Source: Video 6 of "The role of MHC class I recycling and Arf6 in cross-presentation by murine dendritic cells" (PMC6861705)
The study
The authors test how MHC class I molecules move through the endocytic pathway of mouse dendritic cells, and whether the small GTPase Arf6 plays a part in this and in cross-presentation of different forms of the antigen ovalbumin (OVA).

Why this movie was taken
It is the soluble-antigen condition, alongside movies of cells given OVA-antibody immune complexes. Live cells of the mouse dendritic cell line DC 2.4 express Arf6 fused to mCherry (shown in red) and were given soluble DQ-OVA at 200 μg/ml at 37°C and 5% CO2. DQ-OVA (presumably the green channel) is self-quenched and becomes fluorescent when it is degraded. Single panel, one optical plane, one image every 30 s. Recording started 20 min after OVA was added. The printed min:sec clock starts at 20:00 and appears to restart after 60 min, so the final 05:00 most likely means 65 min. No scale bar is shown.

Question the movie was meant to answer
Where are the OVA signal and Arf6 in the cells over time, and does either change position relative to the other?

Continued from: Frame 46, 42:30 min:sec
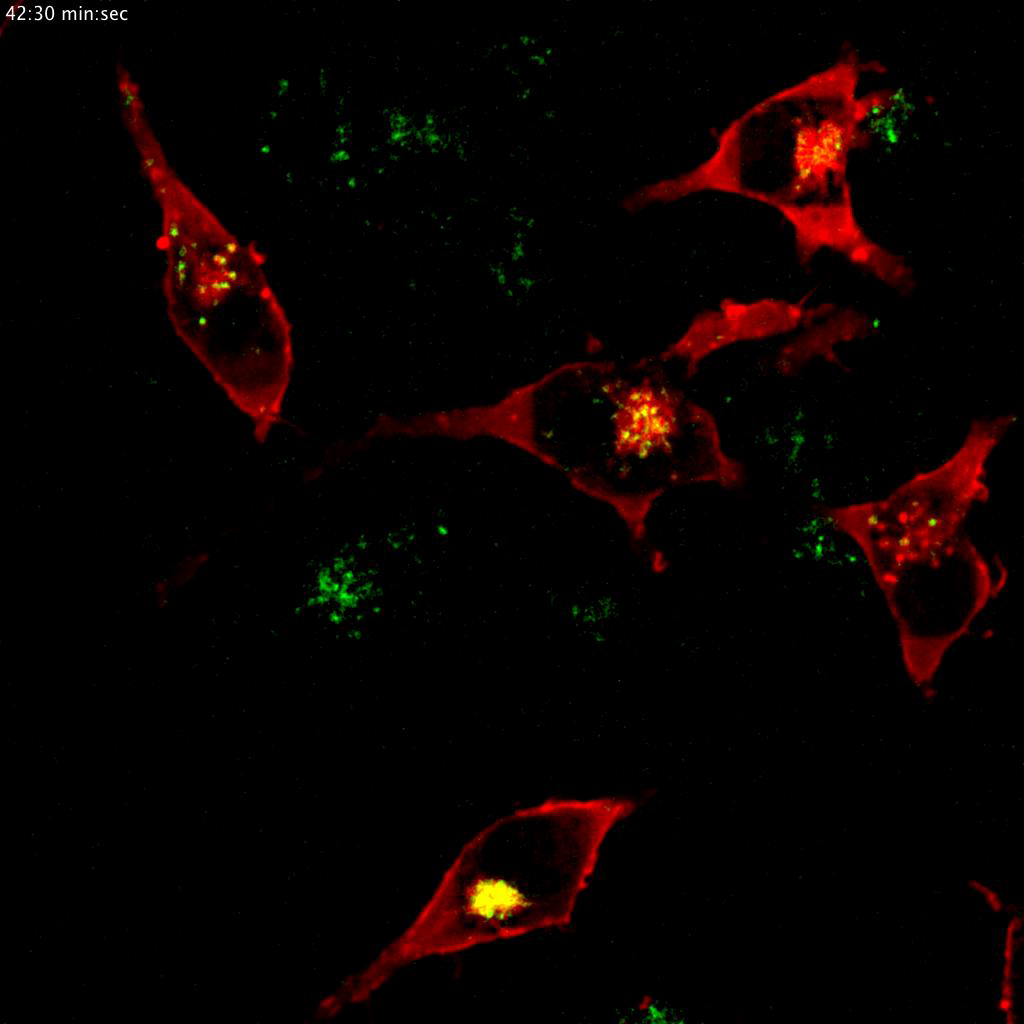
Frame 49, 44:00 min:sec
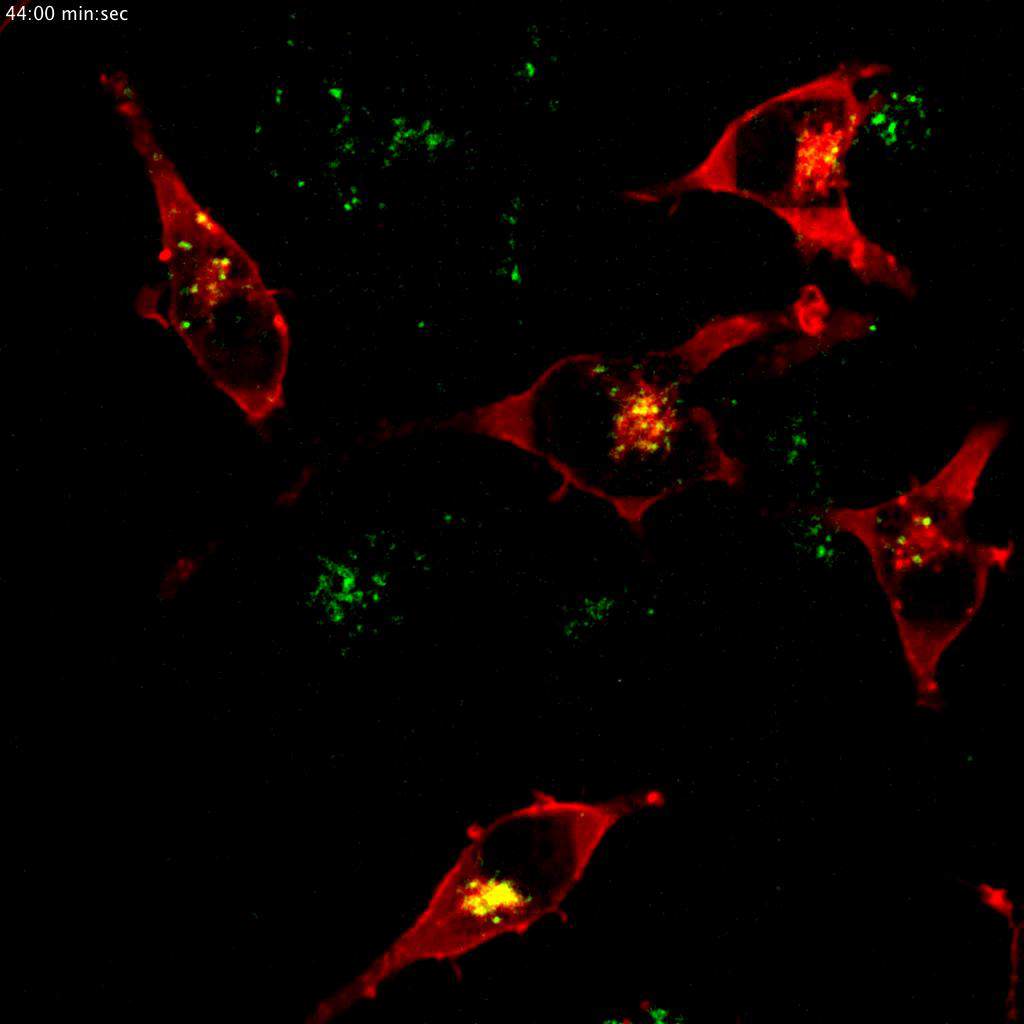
The dendritic cells keep OVA degradation concentrated at the central Arf6 compartment while vesicles rearrange around it. The central cell's overlap stays in bright patches through 44:00, so the build-up noted at 42:30 has lasted; some OVA puncta gather at the cluster's upper nuclear side from 43:30, without the sustained chain seen at 37:30. The lowest cell's mass loosens at 44:00, with more Arf6 visible between OVA patches and a punctum just outside. This probably reflects a cluster of many endosomes rather than one large compartment, although a focal shift could contribute.

In the rightmost cell, a few OVA puncta stay bright as the round Arf6 vesicles become less distinct by 44:00, suggesting that the two do not simply change together. The upper left cell gains a bright punctum at its neck's base, another probable short excursion.

The central cell's upper process forms a branched ruffle by 43:30 that curls into a cup-like ring, consistent with renewed actin-driven folding; uptake remains unseen.

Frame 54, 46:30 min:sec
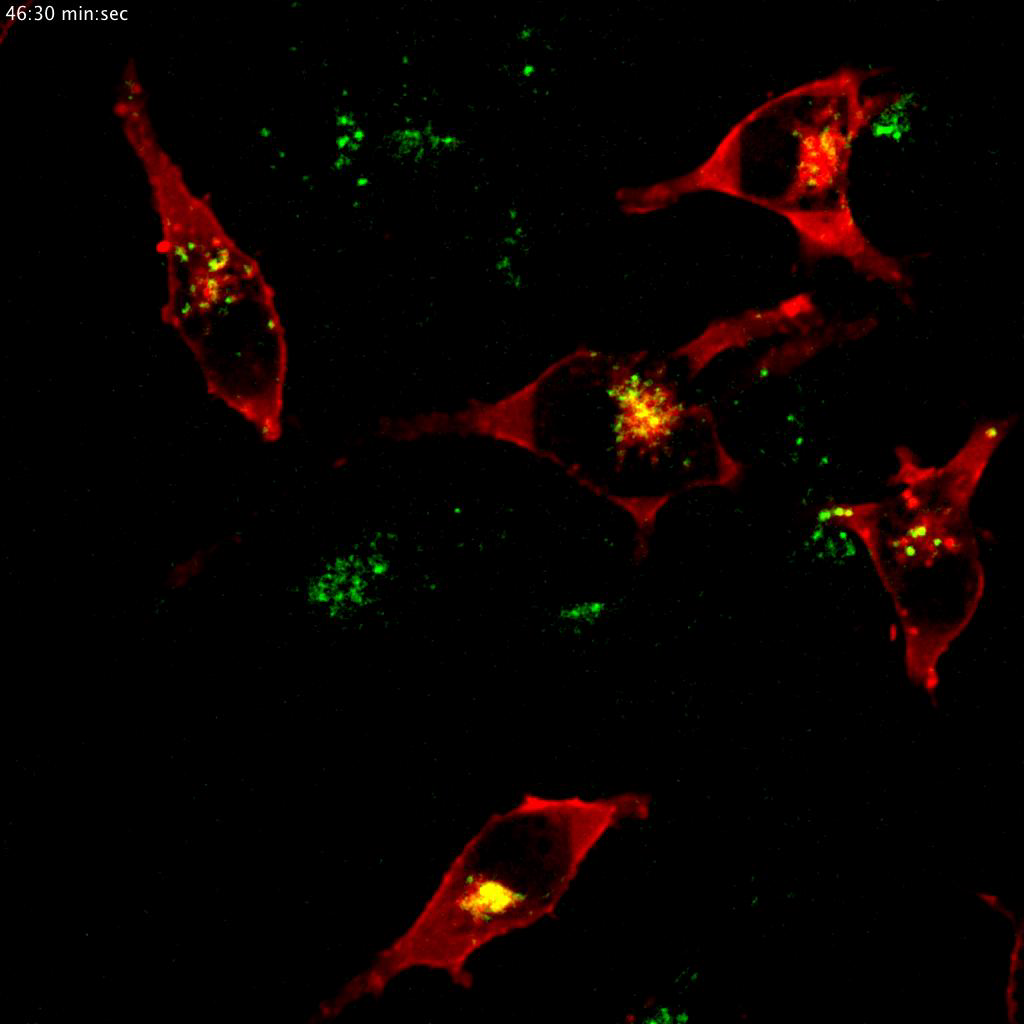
The dendritic cells raise OVA proteolysis around central Arf6, and the rightmost cell now shows it further out as well. In the central cell, OVA signal over the cluster climbs by more than half, and brighter puncta collect at the cluster's upper nuclear margin from 45:30. These margin puncta also carry Arf6, mostly more weakly than the cluster, so they could be outlying parts of the same compartment.

In the rightmost cell, OVA signal among the round Arf6 vesicles roughly doubles by 46:30, with one punctum near the tip of the upper arm, its direction not yet clear, and a short row in the side process that may partly belong to the touching neighbour. In the upper left cell, puncta lie along the process at 44:30 and near its tip at 45:00, then signal is again mostly around the cluster, another probable short excursion. The lowest cell's mass looks tighter from 44:30 but still consists of closely packed patches, as expected for many endosomes.

The central cell's cup collapses into a crumpled, then blunt tip, while the rightmost cell raises a curled ruffle at 46:00 that opens by 46:30, consistent with continuing actin remodelling.

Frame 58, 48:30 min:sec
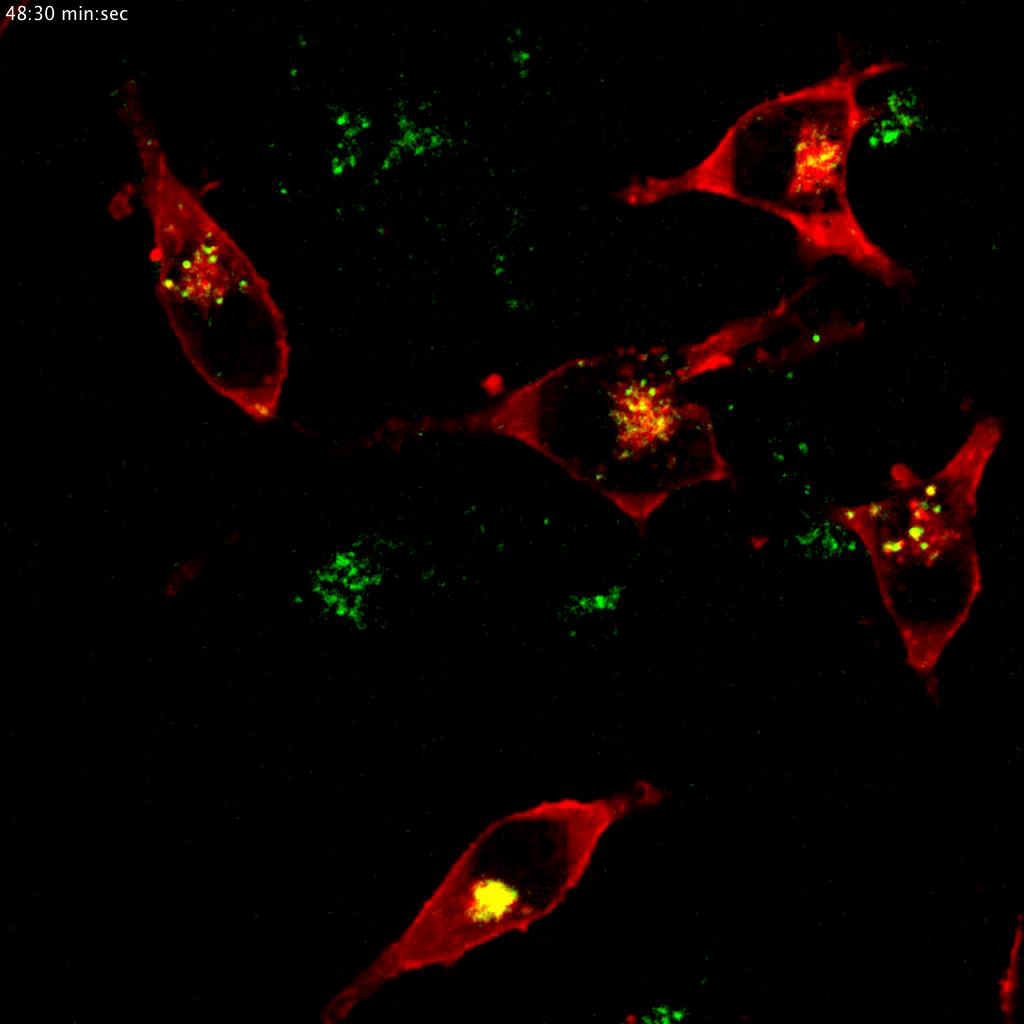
The rightmost dendritic cell now draws OVA-degrading endosomes inward as OVA signal among its round Arf6 vesicles rises by about half. The punctum near its arm tip moves stepwise down the arm through 48:00, and by 48:30 the arm is clear, with a bright punctum near its base. The row in the side process also shifts inward by 47:30, then weakens, while puncta gather among the round Arf6 vesicles. This is probably dynein-driven transport toward the cell centre, and it favours the row belonging to this cell. Delivery alone need not explain the rise, since proteolysis may also continue in endosomes already there.

The central cell's overlap stays in place, though its OVA signal eases from the 46:30 level, perhaps through a focal change. Small Arf6 and OVA puncta appear between the cluster and the base of its upper process by 48:00, perhaps peripheral traffic. The lowest cell's overlap condenses again into a rounder mass.

Beside the central cell's opposite process, an Arf6 hook closes into a ring by 48:00 and a compact bleb-like body by 48:30. It is probably a folding ruffle whose connection lies outside the plane; uptake remains unseen.

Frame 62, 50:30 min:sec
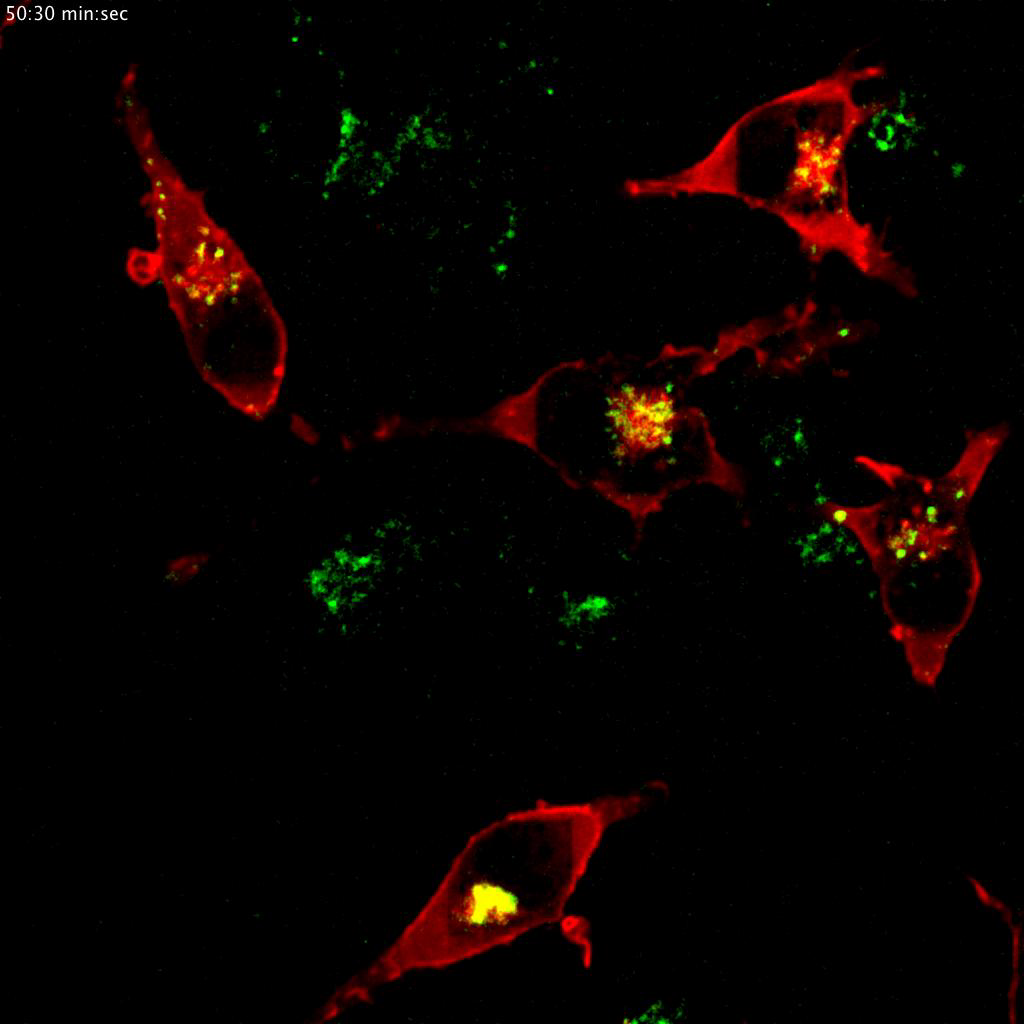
The dendritic cells again send some OVA-degrading vesicles outward while most proteolysis stays at the central Arf6 cluster. In the upper left cell, OVA puncta appear in the neck at 49:30 and line one side of it by 50:30, as if following a microtubule track. In the central cell's lower upper process, a lone OVA punctum drifts slowly outward throughout, while overlap in the cluster strengthens from 50:00. The rightmost cell differs: an arm punctum seen near the tip at 50:00 lies nearer the base by 50:30, consistent with inward transport, whereas a large one appears abruptly at the side process tip, perhaps by fast movement, focal change or from the neighbour. The lowest cell's overlap stays compact.

At the surface, the upper left cell's side knob becomes an attached Arf6 ring with a dark interior by 50:00, still present at 50:30, probably a cup-like ruffle; closure and uptake are not shown. The lowest cell extends a curled side ruffle. The central cell's bleb-like body is gone by 50:00, supporting a transient fold.

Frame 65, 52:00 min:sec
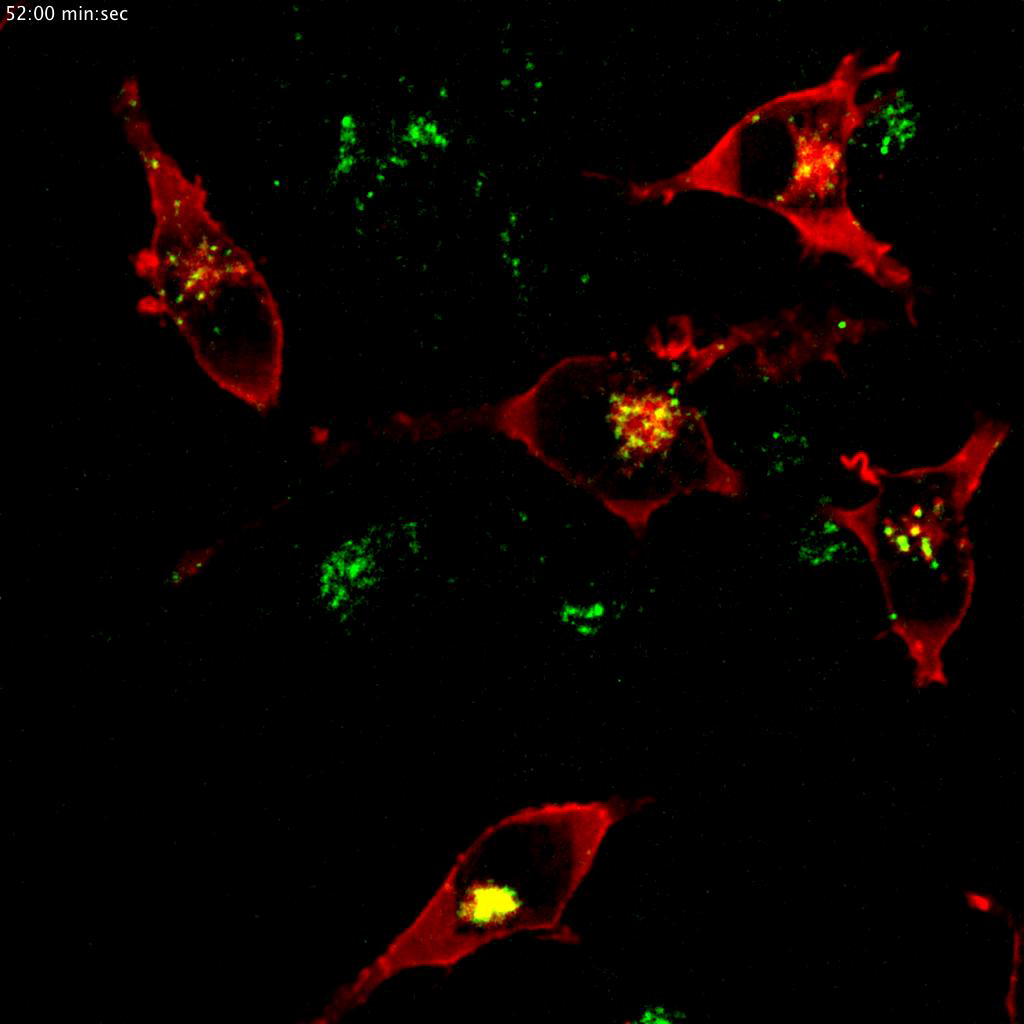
The dendritic cells keep most OVA degradation beside the nucleus, while peripheral vesicles turn over within a minute. In the upper left cell, the row in the neck breaks up by 51:00, leaving only scattered puncta there. OVA shows briefly at the rear tip, then spreads around the Arf6 cluster and toward the edge near the surface folds, so the lined-up row was another transient arrangement. The rightmost cell's large side-tip punctum lasts through 51:00 and is gone by 51:30; by 52:00, bright, partly elongated OVA bodies sit among its central Arf6 vesicles. Inward movement and clustering or fusion are possible, but the punctum's path is not seen. The central cell's lone process punctum now stalls, while OVA puncta line up from the cluster toward that process's base at 52:00.

The upper left cell's Arf6 ring loses its dark interior by 51:00, then a second loop appears beside it and shrinks to a knob. This favours collapsing ruffles, although focal change could contribute. The lowest cell's side ruffle retracts.

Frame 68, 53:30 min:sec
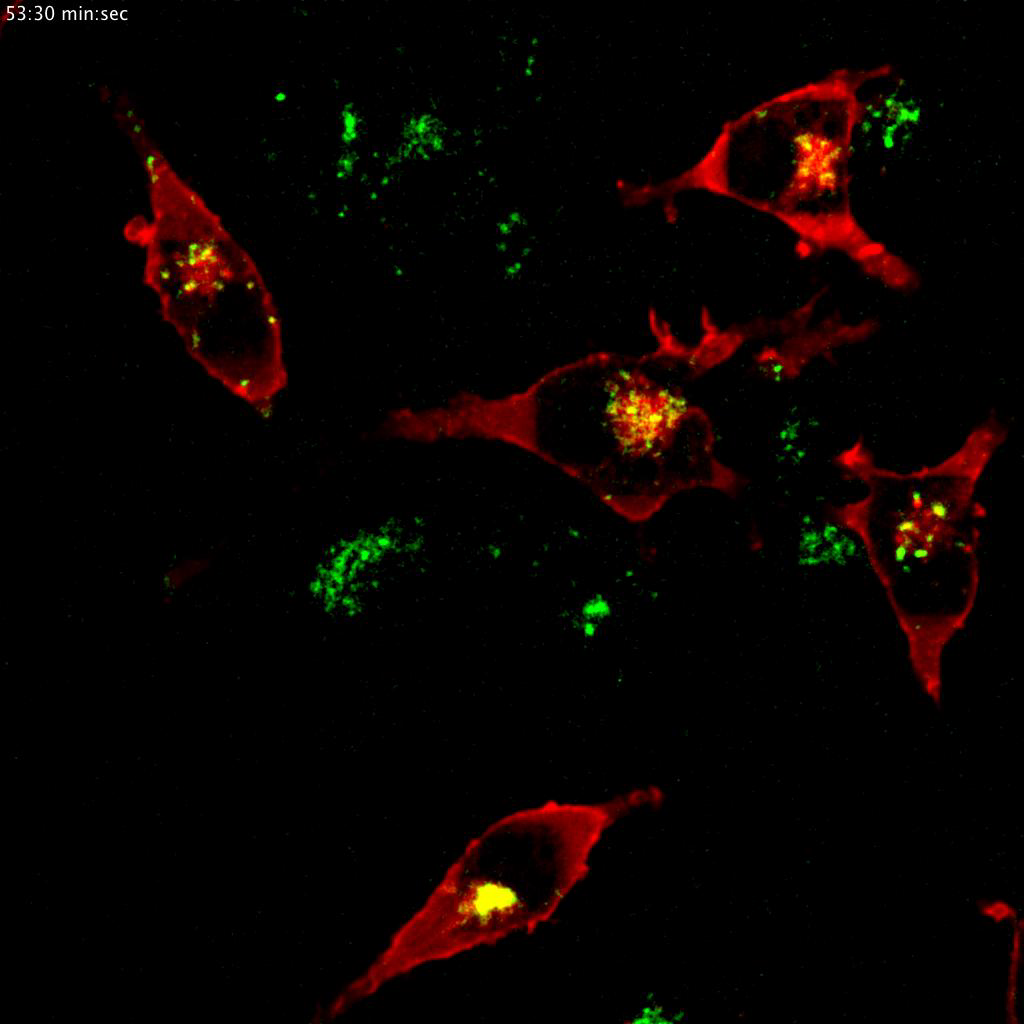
The dendritic cells keep their main sites of OVA proteolysis beside the nucleus while another set of vesicles reaches the periphery. In the upper left cell, OVA puncta appear near the rear at 52:30, then along the edge beside the nucleus by 53:00; by 53:30 they mark that edge, the rear tip and the neck, while bright puncta remain in the Arf6 cluster. This is probably another outward excursion, though some may be peripheral endosomes becoming active or entering the plane.

In the central cell, the OVA line toward the process base is gone by 53:00, so it did not become a lasting route. Its outer process punctum disappears by 52:30 as puncta appear nearer the cell body, suggesting inward movement without showing the path. The lowest cell's overlap stays compact.

The central cell's upper ruffle coils into nested folds at 52:30, collapses, then raises two projections by 53:30, while the opposite process shortens and thickens, probably through actin remodelling and retraction.

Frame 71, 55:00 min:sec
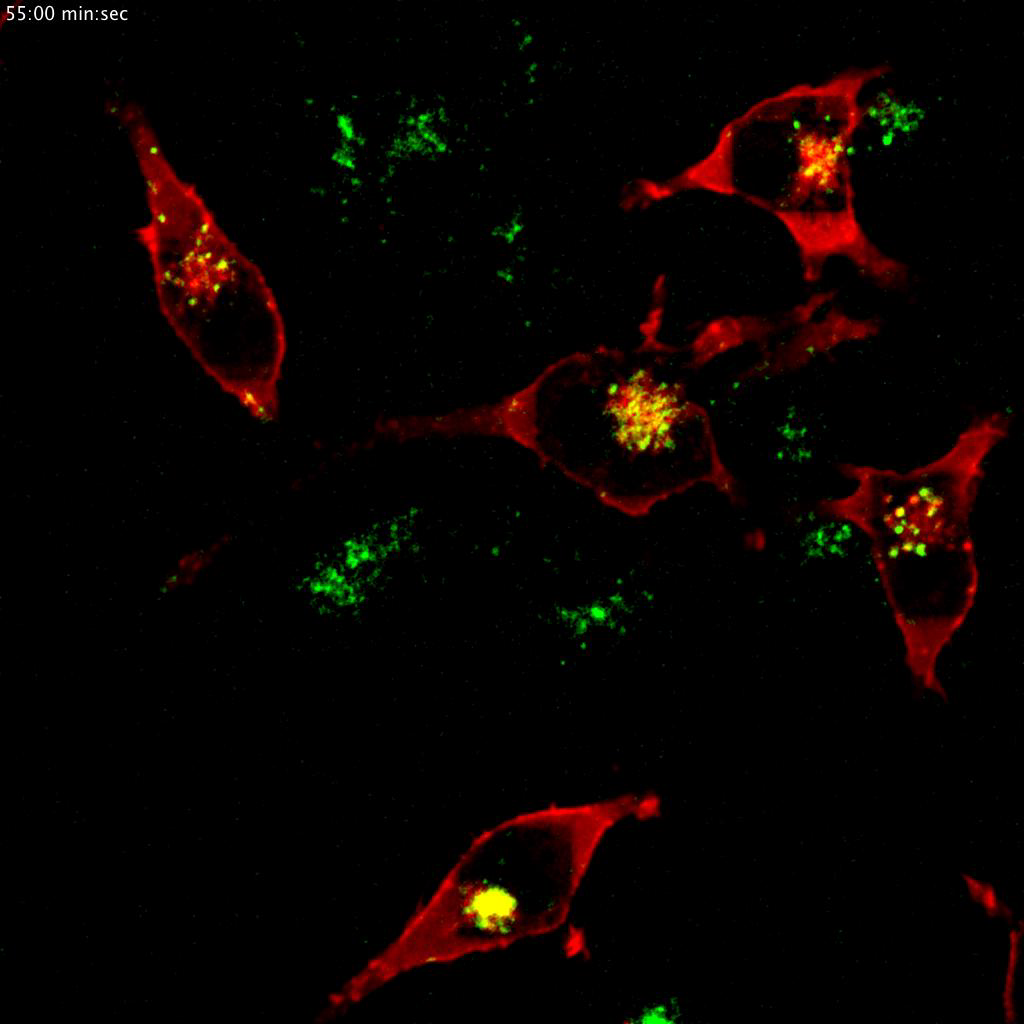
The dendritic cells again let some OVA-degrading vesicles range outward while their main sites of proteolysis stay at central Arf6. In the central cell, a punctum in the lower upper process drifts outward until 54:30, then nearly stops. Others form a loose row between the cluster and that process; the outer ones show no more Arf6 than OVA puncta in non-expressing cells, so they may lie in a neighbour rather than on a route of this cell. In the upper right cell, distinct OVA puncta sit just outside the dense Arf6 cluster by 55:00; those inside the cell carry some Arf6, while the outermost, without it, probably belong to its neighbour.

The rightmost cell shows more, rounder OVA puncta interspersed with round Arf6 vesicles, probably from fission, newly active endosomes or focal change. The upper left cell clears its edge beside the nucleus but keeps OVA at the rear tip and neck. The lowest cell's overlap becomes rounder.

The central cell's opposite process thins and extends again, so its shortening was temporary. The lowest cell's side ruffle condenses into a body with no clear connection in this plane.

